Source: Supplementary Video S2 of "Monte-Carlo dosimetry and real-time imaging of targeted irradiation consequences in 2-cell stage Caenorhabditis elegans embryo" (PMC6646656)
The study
The authors use a charged-particle microbeam to send a counted number of 3 MeV protons into one chosen nucleus of a living 2-cell C. elegans embryo, film the embryo afterwards, and calculate the energy deposited.

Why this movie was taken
It is the irradiated example for strain WS1433 (opIs34[hus-1::GFP]); a separate movie shows the control. HUS-1::GFP (grey; single channel, single panel) tags a nuclear DNA damage checkpoint protein of the 9-1-1 complex. The AB nucleus was targeted at time 0 with a 1.5 µm beam spot (10,000 protons in the matching figure). AB is the larger, anterior cell, here on the left; P1 is the smaller, posterior cell, not targeted. Epifluorescence, 63x objective, one image every 10 s; the printed clock (min:s) runs from 00:00 to 31:40. The scale bar has no printed length; it is 10 µm in the matching figure.

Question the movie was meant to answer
Does the distribution of HUS-1::GFP change after one nucleus is irradiated, and if so when, and in which cells?

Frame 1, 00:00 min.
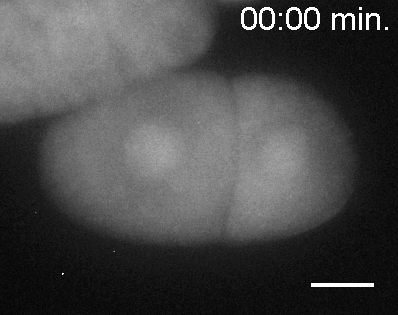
The two-cell embryo still has both nuclei closed, with HUS-1::GFP concentrated but diffuse in each, the resting pattern against which damage must be judged. The larger anterior cell, AB, and the smaller posterior germline-lineage cell, P1, are separated by a complete boundary. Early C. elegans cells are known to alternate DNA replication and mitosis with almost no gap phases, and AB normally divides before P1, partly because the ATL-1/CHK-1 replication checkpoint slows P1 [PMC2660272]. One frame cannot say whether either nucleus is in interphase or already in prophase.

HUS-1 is one subunit of the ring-shaped 9-1-1 clamp. In other work, the clamp is loaded where resected or stalled DNA exposes single strands, helping activate the ATR kinase (ATL-1 in worms); in the worm germline, HUS-1::GFP gathers into foci after ionizing radiation [PMC4199516]. Protons delivered to AB's nucleus should break its DNA, leaving P1 as an internal comparison within the same eggshell.

At time zero, neither nucleus shows distinct foci or condensed chromosomes, and the two exceed their own cytoplasm by about the same amount. The nuclear enrichment suggests that both envelopes still retain the protein. The cytoplasmic haze probably combines unimported HUS-1 with autofluorescence and out-of-focus light, so small or faint clusters could be hidden.

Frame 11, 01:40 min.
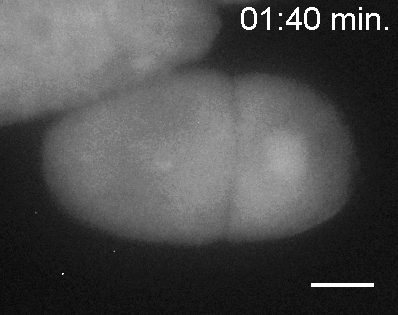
AB enters mitosis within about a minute of irradiation, and a small part of its HUS-1 stays concentrated at one spot as the rest disperses. A brighter patch emerges on the posterior side of the still-rounded AB nucleus by 00:50. Between then and 01:20 the diffuse nuclear pool vanishes, probably because the envelope becomes permeable and soluble HUS-1 mixes into the cytoplasm. This timing suggests AB was already in late prophase when hit.

The compact focus is clearest at 01:10–01:20 and fainter by 01:40. It appeared before the pool dispersed and measures about 1.5 by 1.1 µm, roughly the beam's width, which fits 9-1-1 clamps loading on proton-damaged chromatin. HUS-1 on normally condensing chromosomes is the alternative, but in the unirradiated control embryo AB loses its pool by about 01:00 and leaves no focus, which argues against it. The fading at 01:40 could mean release or movement out of focus. P1 keeps its nuclear HUS-1 without a lasting focus, consistent with its later cycle and its not being targeted.

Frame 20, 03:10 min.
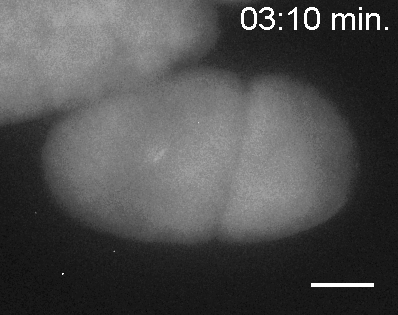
HUS-1 remains bound to AB's chromatin through mitosis, mainly at one site, while P1 enters mitosis and loses its nuclear pool without a comparable focus. The AB focus is sharp again from 01:50, so its faintness at 01:40 was probably defocus rather than lasting release. Between about 02:00 and 02:40 a second, smaller site shows roughly 3 µm from the main one, so more than one chromatin segment probably carries the clamp. The main site then becomes a short bar whose tilt has changed by 03:00–03:10, as expected if HUS-1 rides on chromosomes being moved by the spindle. The bar, under 3 µm long, seems too short to be a whole metaphase plate (about 5 µm in the paper's histone-labelled strain), which favours retention on damaged chromatin. I see no separating chromatin yet.

P1's nuclear HUS-1 shrinks and dims from about 02:00 and is dispersed by 02:40, probably because its envelope became permeable. That is roughly 80–90 seconds after AB, so the normal division order holds and AB's damage did not visibly block entry into mitosis. The AB–P1 boundary now slants, probably pushed by AB's reorienting or lengthening spindle.

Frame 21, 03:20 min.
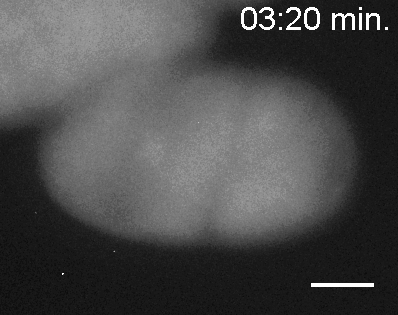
AB still holds a local concentration of HUS-1, and nothing in these ten seconds shows that it has been released from chromatin. The short bar softens into a broader, fainter patch at nearly the same place, but the outlines of this embryo and its neighbour blur too. A focal shift therefore explains the change better than HUS-1 unloading, as it probably did at 01:40. The blur also hides whether the bar has begun to split, so I cannot tell metaphase from early anaphase.

P1 remains without a nuclear pool or distinct focus, consistent with continuing mitosis, although a faint focus would be lost at this focal plane. The boundary between the cells stays slanted. A dim oblique band crosses AB near the HUS-1 patch; it could reflect the spindle region or the start of furrowing, but no membrane ingression is clear. AB's division outcome is still open.

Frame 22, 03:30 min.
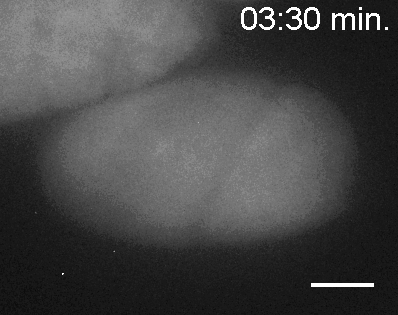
AB probably still carries HUS-1 on its chromatin, with no clear step in its division over these ten seconds. A small, faint concentration persists close to its previous site, slightly nearer the AB–P1 boundary. The whole embryo dims and its outline softens and narrows while the neighbouring embryo shows more internal texture, so a change of focal plane explains both the weaker signal and the small displacement better than HUS-1 unloading or chromosome movement.

The dim oblique band that crossed AB at 03:20 is no longer distinct. That weakens the idea of an established furrow, although an early one near one surface could be missed at this depth. A diffuse brighter area lies between the patch and P1, but it was already there, and I would not read it as a separated chromosome set.

P1 still has no re-formed nuclear pool or compact focus, which fits continuing mitosis. AB's anaphase remains unproven.

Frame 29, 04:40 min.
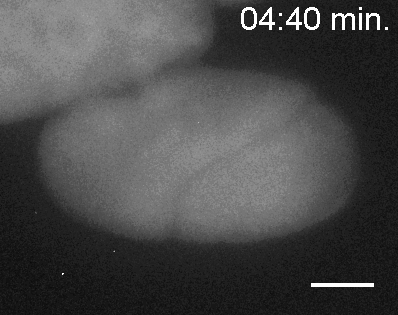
AB is probably passing through anaphase into early cytokinesis, and its HUS-1 is drawn out along the axis of division. The focus returns at 03:40, so its weakness at 03:30 was mostly defocus. It then lengthens from about 3.5 µm to nearly 5 µm by 04:10 while dimming. By 04:40 it is barely above the noise and begins to read as two unequal signals about 6 µm apart, a small spot toward AB's anterior half and a broader patch toward P1. A normal metaphase plate would lie across the spindle, so a streak running roughly along it suggests damaged chromatin stretched between the separating sets. The paper's histone-labelled embryo, irradiated the same way, shows such chromatin bridges in AB. In the HUS-1 control, no streak is seen at the matching stage.

The AB–P1 boundary grows more oblique and bows, with AB's upper part reaching over P1, probably as AB's spindle elongates and skews inside the shell. By 04:40 an indentation appears on AB's surface beside the neighbouring embryo, probably the first sign of AB's furrow, about 3.5 minutes after its pool dispersed. The damage has apparently not stopped mitotic exit. P1 shows neither a re-formed nuclear pool nor a focus, consistent with its later mitosis.

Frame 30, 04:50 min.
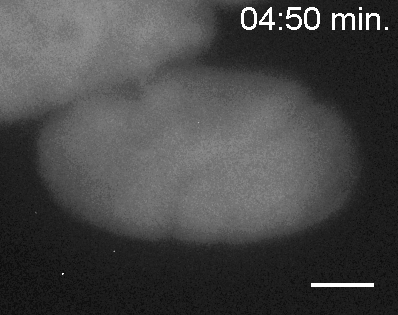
AB is probably continuing into cytokinesis, since the indentation on its surface beside the neighbouring embryo persists and looks slightly more distinct, with a rounded shoulder on its posterior side. A dent that survives a change of focus is more likely a real furrow, where an actomyosin ring would be drawing the membrane inward. I still see no membrane crossing AB, and the contact with the neighbouring embryo could shape part of this notch.

The AB–P1 boundary, distinct ten seconds ago, is now largely blurred in its middle and the cytoplasm looks more uniform. The two cells have almost certainly not fused; the focal plane has shifted, as it did at 03:20–03:30. AB's HUS-1 is close to the noise, but the two weak, unequal signals on either side of the coming cleft fit chromatin that has been pulled apart, rather than complete unloading of the clamp. Late import into re-forming nuclei could also contribute, because the control's AB daughters first regain faint HUS-1 at about this time. P1 has no re-formed nuclear pool or focus, consistent with continuing mitosis.

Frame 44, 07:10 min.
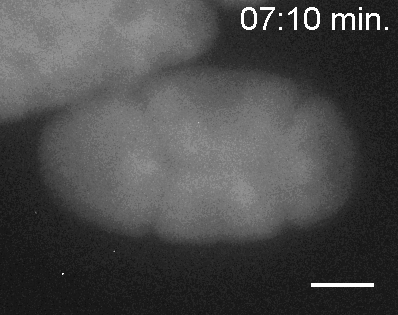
Both cells have divided and HUS-1 is gathering again in the daughters, so proton damage to AB did not block cytokinesis. AB's surface notch becomes a cleft between the anterior daughter, ABa, and ABp by about 06:10, confirming it as a furrow. P1's furrow shows on its inner side, facing ABp, by about 05:30–05:40 and on its outer surface by about 06:20, cutting off P2 posteriorly from EMS. ABp and EMS lie on opposite sides of the embryo between ABa and P2, the usual four-cell diamond, so spindle orientation looks grossly normal.

The two weak HUS-1 signals in AB's halves move apart from 05:00. At 05:20–05:40 ABa's has a faint tail pointing at the cleft and its sister, as stretched or lagging chromatin would; no continuous bridge is visible. Diffuse patches then build in ABa, EMS and P2 from about 06:20, with a fainter one in ABp by 07:10. Re-forming envelopes are probably importing HUS-1.

AB entered mitosis about 80 seconds before P1, yet its daughters show no lead in recovery. In the control, ABa already has a clear round pool by 05:30 and both AB daughters stay well ahead of EMS and P2 at 07:10. Damaged or bridged chromatin has therefore probably slowed nuclear reassembly in ABa and ABp, though one control embryo and focal depth limit the comparison.

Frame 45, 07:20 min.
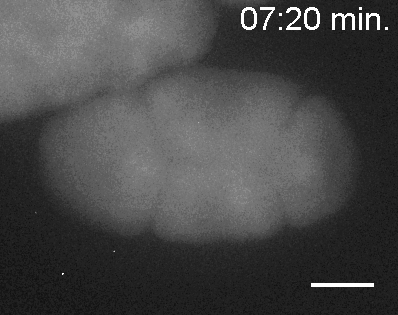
The four cells have probably not changed state in these ten seconds; their nuclei should still be importing HUS-1. The patches in ABa, EMS and P2 stay in place but look weaker and more diffuse, and ABp's is barely separable from its cytoplasm. Because the weakening spans daughters of both irradiated AB and untargeted P1, it argues against a damage-specific release of HUS-1. It is also too quick and too uniform for export or renewed envelope breakdown so soon after division. A change of focal plane explains it better, since the clefts between cells become clearer at the same moment.

Those clefts, beside ABa and on both sides of P2, support complete separation of the sisters, with P2 now a distinct rounded cell at the posterior end. ABa's patch spreads out with the others, so this frame cannot tell an ordinary re-forming nucleus from one that also carries a small damage focus. A focus in either AB daughter could be hidden.

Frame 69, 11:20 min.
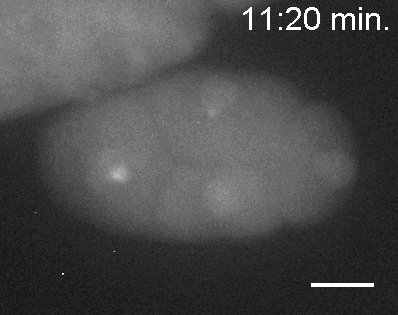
Both daughters of irradiated AB now concentrate HUS-1 into compact foci, while EMS and P2, from untargeted P1, keep only diffuse nuclear HUS-1. All four nuclei have regained the protein by 08:00, so import resumed in both lineages. A compact spot is already traceable in ABa by 07:30–07:40, and foci stand out clearly in ABa and ABp by 08:40. ABa's brightens strongly to about 11:10 and persists, while ABp's stays smaller and fainter at one edge of its nucleus. The control embryo's AB daughters show only smooth, round pools at these times, so the foci are not a normal feature of the cycle.

The lineage-restricted pattern suggests that both sisters inherited damaged chromatin. In other work replication starts as chromatin decondenses in late telophase [PMC4521082], so 9-1-1 clamps may be reloading as forks meet the lesions, while some HUS-1 probably stayed bound through anaphase. ABa's brighter focus could mean more damaged DNA or better focus. As the nuclei move apart, both foci lie on the sides facing the sister cell. That placement, with the streak and tail seen during division, favours chromatin that bridged or lagged between them, as the paper's histone-labelled embryo shows directly; no bridge is visible here.

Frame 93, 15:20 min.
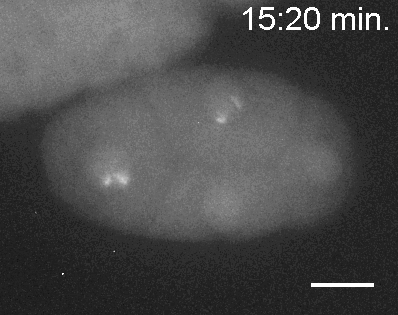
HUS-1 remains bound to chromatin in both AB daughters, and the damaged regions now resolve into two main sites in each. ABa's single bright focus broadens from about 12:00, shows a second lobe by 12:40 and is two sites about 3 µm apart by 13:30–14:00, both still on one side of its nucleus. In ABp the edge focus strengthens by 12:00, when a weaker site also appears across the nucleus, nearly 4 µm away; by 15:20 this second site is a short bar. Two sites do not exclude bridged chromatin, because several chromosome segments could have been stretched, and AB itself briefly showed two sites about 3 µm apart in mitosis.

The sites may be damaged chromosome segments becoming distinct as chromatin moves or begins to condense before mitosis, with more clamps loading during replication; nuclear rotation or focus could contribute. Diffuse HUS-1 still surrounds the foci, so neither AB nucleus has visibly broken down. EMS and P2 keep diffuse nuclear HUS-1 without foci, so the response stays within the irradiated lineage. No new furrow appears, but this interval alone cannot show a checkpoint delay.

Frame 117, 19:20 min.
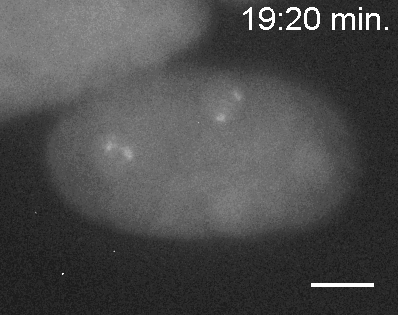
Both AB daughters keep HUS-1 bound at damaged chromatin, and in ABa those sites are moving within the nucleus. ABa's two sites stay about 3 µm apart. The pair then tilts by about 20° and drifts about 4 µm, fastest after 18:00, from one side of the diffuse nuclear pool to the opposite side. Staying paired suggests that the nucleus rotates, perhaps pulled by centrosomes as they position before mitosis, though chromatin could also be moving inside it.

ABa's sites fade by 18:40 and sharpen again at 19:20, so part of the dimming is focal; some net loss remains, from bleaching or partial unloading. ABp's two sites barely move, and its bar shortens to a spot, possibly seen more end-on.

Diffuse HUS-1 persists in all four nuclei, so envelope breakdown is not evident. EMS and P2 still lack foci. The persistence in ABa and ABp is now informative: in the control embryo the AB daughters lose their pools by about 17:20, some 16–17 minutes after AB lost its own, whereas here 18 minutes have passed and both are intact. A cell-cycle delay in the irradiated lineage is therefore probable, within the limits of one control.

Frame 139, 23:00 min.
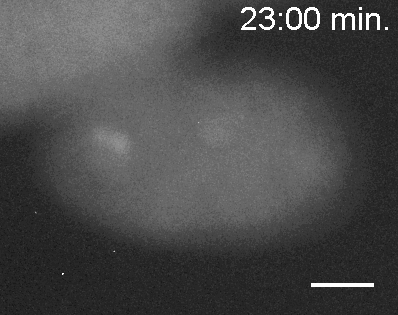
HUS-1 stays bound at paired sites in ABa and ABp for at least three more minutes, so the damage signal is sustained rather than transient. ABa's sites keep their spacing and nearly their tilt until 22:20, so the earlier turn has stopped. ABp's sites persist near the edge of its round, diffuse pool as the nucleus drifts inward by 1–2 µm or slightly more. Those pools suggest intact envelopes, while EMS and P2 still show no foci.

The AB daughters are now clearly late. By 22:20, about 21 minutes after AB lost its pool, neither has visibly entered mitosis, against 16–17 minutes in the control. ATL-1/CHK-1 signalling could be holding them back. Cool conditions or illumination stress explain this poorly, because EMS is close to schedule: its pool fades from about 22:20, roughly 20 minutes after P1's, against 19 minutes in the control. EMS therefore seems to be starting mitosis while ABa still has an intact nucleus, reversing the normal order. ABp's pool also weakens by 22:50.

At 23:00 ABa's sites merge into a smear and ABp's become a faint patch. The neighbouring embryo blurs too, so this step is likelier defocus than HUS-1 release.

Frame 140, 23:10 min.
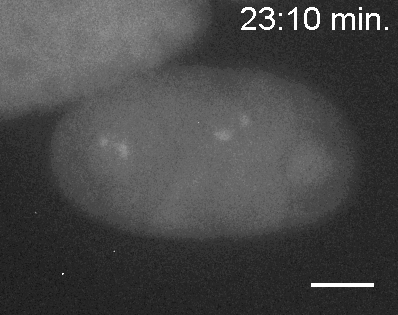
HUS-1 is still bound at paired sites in both AB daughters, and ABp has probably lost its nuclear envelope. As focus returns, ABa's smear resolves into two sites about 3 µm apart and ABp's faint patch into two about 4 µm apart, so the change at 23:00 was defocus rather than unloading.

ABp's sites now lie in nearly uniform cytoplasm, without the round diffuse pool seen at 22:20, whereas ABa keeps a faint pool beside its sites and P2 a clear one. This resembles AB at 01:10–01:30, when soluble HUS-1 dispersed but a chromatin-bound fraction remained. ABp therefore appears to be entering mitosis still carrying damage, about 22 minutes after AB did.

EMS's pool also remains gone although the embryo outline is sharp, and it was already fading in focus before the blur, so its envelope has probably broken down too. EMS and P2 show no foci, and no furrow is visible. ABa's remaining pool suggests that it lags ABp, whereas in other work ABa and ABp divide in close synchrony even after UV damage [PMC5058509].

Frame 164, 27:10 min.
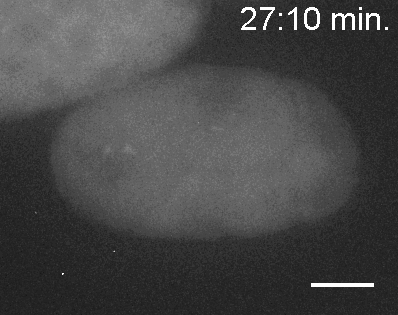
Mitotic entry has probably now spread to ABa, while both irradiated AB daughters carry HUS-1 on damaged chromatin. ABa's faint pool fades from about 24:00 and is gone by 25:30, leaving its paired sites bound, so ABa follows ABp by more than a minute. ABa's nucleus has lasted about 23 minutes since AB's pool was lost, against 16–17 in the control. A darker region appears beside ABp's sites from about 24:00 and beside ABa's from about 25:50, each after that cell's pool has gone. It is probably the spindle area excluding autofluorescent yolk, which supports mitosis. P2 keeps a weak, fairly steady round pool to 27:10, so its apparent blurring is mostly focus and its nucleus is probably still closed.

ABa's sites turn until almost level with the embryo's long axis but stay about 3–3.5 µm apart, so I see no anaphase separation. ABp's sites weaken and end as one thin streak. Focus explains the fluctuations; the overall weakening suggests bleaching, unloading or both.

ABp shows no clear furrow four minutes after losing its pool. Control AB daughters show a furrow about three minutes after pool loss, but an AB-daughter division directed along the line of sight could be hidden here. EMS's outer surface shows the first hint of a notch by 26:50–27:10, without foci.

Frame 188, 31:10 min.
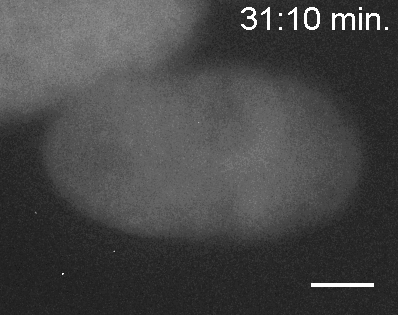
HUS-1 at damaged chromatin in both AB daughters fades towards the detection limit, without any visible sorting to opposite poles. ABa's two sites are still clear at 27:50, weaken from 28:30 and fluctuate with focus, yet remain about 3–4 µm apart while traceable at 30:10–30:30; by 31:10 only traces are left. ABp's single spot is distinct to about 28:20 and then only intermittently near the noise. Embryo outlines soften as the sites fade, so defocus and bleaching probably explain much of the loss; unloading cannot be excluded.

The darker areas in ABa and ABp persist and no nuclear pool returns in either. In the control, AB daughters rebuild visible nuclei about four to five minutes after losing their pools; ABp has now gone eight and ABa nearly seven. P2's pool stays visible until about 29:00, so bleaching alone should not hide a normal new nucleus. The second mitosis in the AB daughters is therefore probably prolonged, or reassembly impaired, although focal depth remains a limit.

The notch on EMS's outer surface deepens from 27:30 and is probably EMS's furrow, since it lies well behind the ABa–EMS boundary. P2's pool disappears between about 29:10 and 30:10 without foci, consistent with mitosis. Foci have been seen only in the irradiated lineage.

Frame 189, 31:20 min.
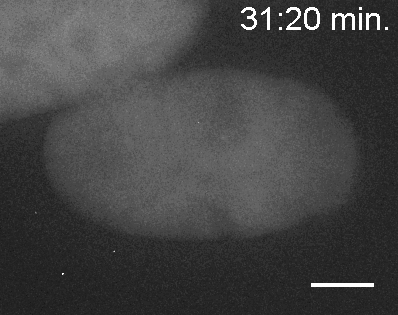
HUS-1 becomes detectable again at damaged chromatin in both AB daughters as the outlines of this embryo and its neighbour sharpen. A compact spot stands out in ABp, next to the dark area, and a fainter one in ABa at the site followed before. As at 23:10, a return of focus brings bound sites back, so the fading before now was at least partly defocus and the 9-1-1 clamp has not been fully cleared. The signals are far weaker than earlier, so bleaching or partial unloading has probably also occurred.

No clear nuclear pool has re-formed in either AB daughter or P2. That fits mitosis still under way, but a weakly filled nucleus out of focus could be missed.

The cleft on EMS's outer surface and the dark area near ABp's outer surface both become better defined. They persist through the focal change and so are real. The dark area lies beside bound HUS-1 and resembles a spindle region more than a furrow, since no membrane crosses ABp. Completion of either AB daughter's division remains unproven.

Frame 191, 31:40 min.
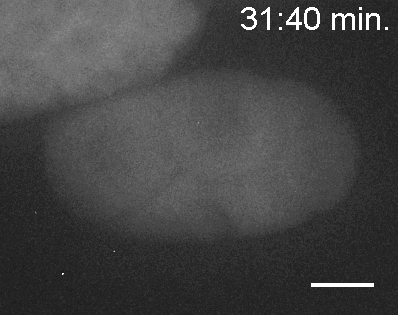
EMS is completing its division as the movie ends, while the irradiated AB daughters show no sign of finishing theirs. At 31:30–31:40 an oblique boundary runs inward from EMS's cleft and separates anterior from posterior cytoplasm, probably MS from E. A second line on its anterior side is the ABa–EMS boundary, so the cleft lies within EMS and is its furrow. In the control, EMS also divides without foci, but only after all four AB granddaughter nuclei have re-formed; here EMS divides ahead of the AB daughters' recovery.

HUS-1 cannot be found at damaged chromatin in ABa or ABp in the last frame. Cell boundaries become distinct at the same moment, so the focal plane has probably moved away from the chromosomes again, and this loss does not show repair. No nuclear pool has re-formed in either AB daughter, about nine minutes after ABp lost its own and seven after ABa.

Across the movie, lasting HUS-1 foci appeared only in AB and its daughters, sustained for many minutes, which supports a response confined to the irradiated lineage. Compared with the control, these daughters entered mitosis about six minutes late, so the damage very probably delayed the second division, with one embryo of each kind as the caveat.

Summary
HUS-1 belongs to the 9-1-1 clamp, which in other work loads onto damaged DNA and helps activate checkpoint signalling. At 00:00 it is diffuse in both nuclei. A patch emerges in irradiated AB by 00:50. By 01:20 AB's soluble pool has dispersed, probably at envelope breakdown, but a compact focus remains. From 03:40 it is drawn into a streak along the division axis, which dims and becomes two weak signals, one in each half of AB, by about 04:50. Untargeted P1 loses its pool by 02:40 without a lasting focus.

Both cells divide, giving four cells by 07:10, and all four nuclei regain diffuse HUS-1 by 08:00. Foci gather only in AB's daughters, ABa and ABp, clearly from 08:40, on the sides facing each other, and resolve into paired sites by about 14:00. The sites persist as ABp loses its diffuse pool by 23:10 and ABa by about 25:00, probably entering mitosis. They then fade with focus and bleaching, are still traceable at 31:20 and are not found at 31:40. EMS divides by the end; completion of the AB daughters' divisions is not shown.

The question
The distribution does change, first in AB within a minute (00:50), then in both its daughters until at least 31:20. P1, EMS and P2 show no lasting foci. The frame at 11:20 is the clearest: ABa has a bright focus and ABp a smaller one, while EMS and P2 are diffuse. At 23:10 each AB daughter carries two sites.

The movie answers clearly where and when foci appear in this embryo. The control embryo, filmed the same way, shows smooth nuclear pools and no foci at the same stages, so with P1's lineage as an internal comparison irradiation is the likely cause. One embryo of each kind cannot measure variability, and focus changes, as at 03:30, limit onset and loss times.

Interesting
1. AB divides despite a focus that persists into mitosis, the focus is stretched along the division axis, and foci then reappear on facing sides of the daughters. Damage late in prophase may escape arrest and be inherited through bridged chromatin. The paper's histone-labelled embryo, irradiated the same way, shows AB chromatin bridges. I am fairly confident of the sequence, less that HUS-1 marks the bridge itself. Filming HUS-1 with labelled histone in three dimensions, after hits at staged cycle times, would test it.

2. Each daughter has two sites about 3–4 µm apart, and ABa's move as a pair; AB itself briefly showed two sites about 3 µm apart. They could be damaged segments of different chromosomes, or separately grouped maternal and paternal chromatin. The pairing is well supported, its cause a guess. Labelling one parental genome or varying the beam position would distinguish these.

3. Damage selectively delays AB's daughters. From AB's pool loss to theirs takes about 22 minutes in ABp and 23 in ABa, against 16–17 in the control, while P1 to EMS takes about 20 against 19. EMS therefore enters mitosis with or before the AB daughters instead of about five minutes after them. The paper's irradiated GZ264 embryo shows the same order, EMS, then ABp, then ABa. P2 is also a few minutes late, so some delay may not be confined to the AB lineage. Timing envelope breakdown in more embryos, including ones depleted of ATL-1 or CHK-1, would test whether the checkpoint is responsible.

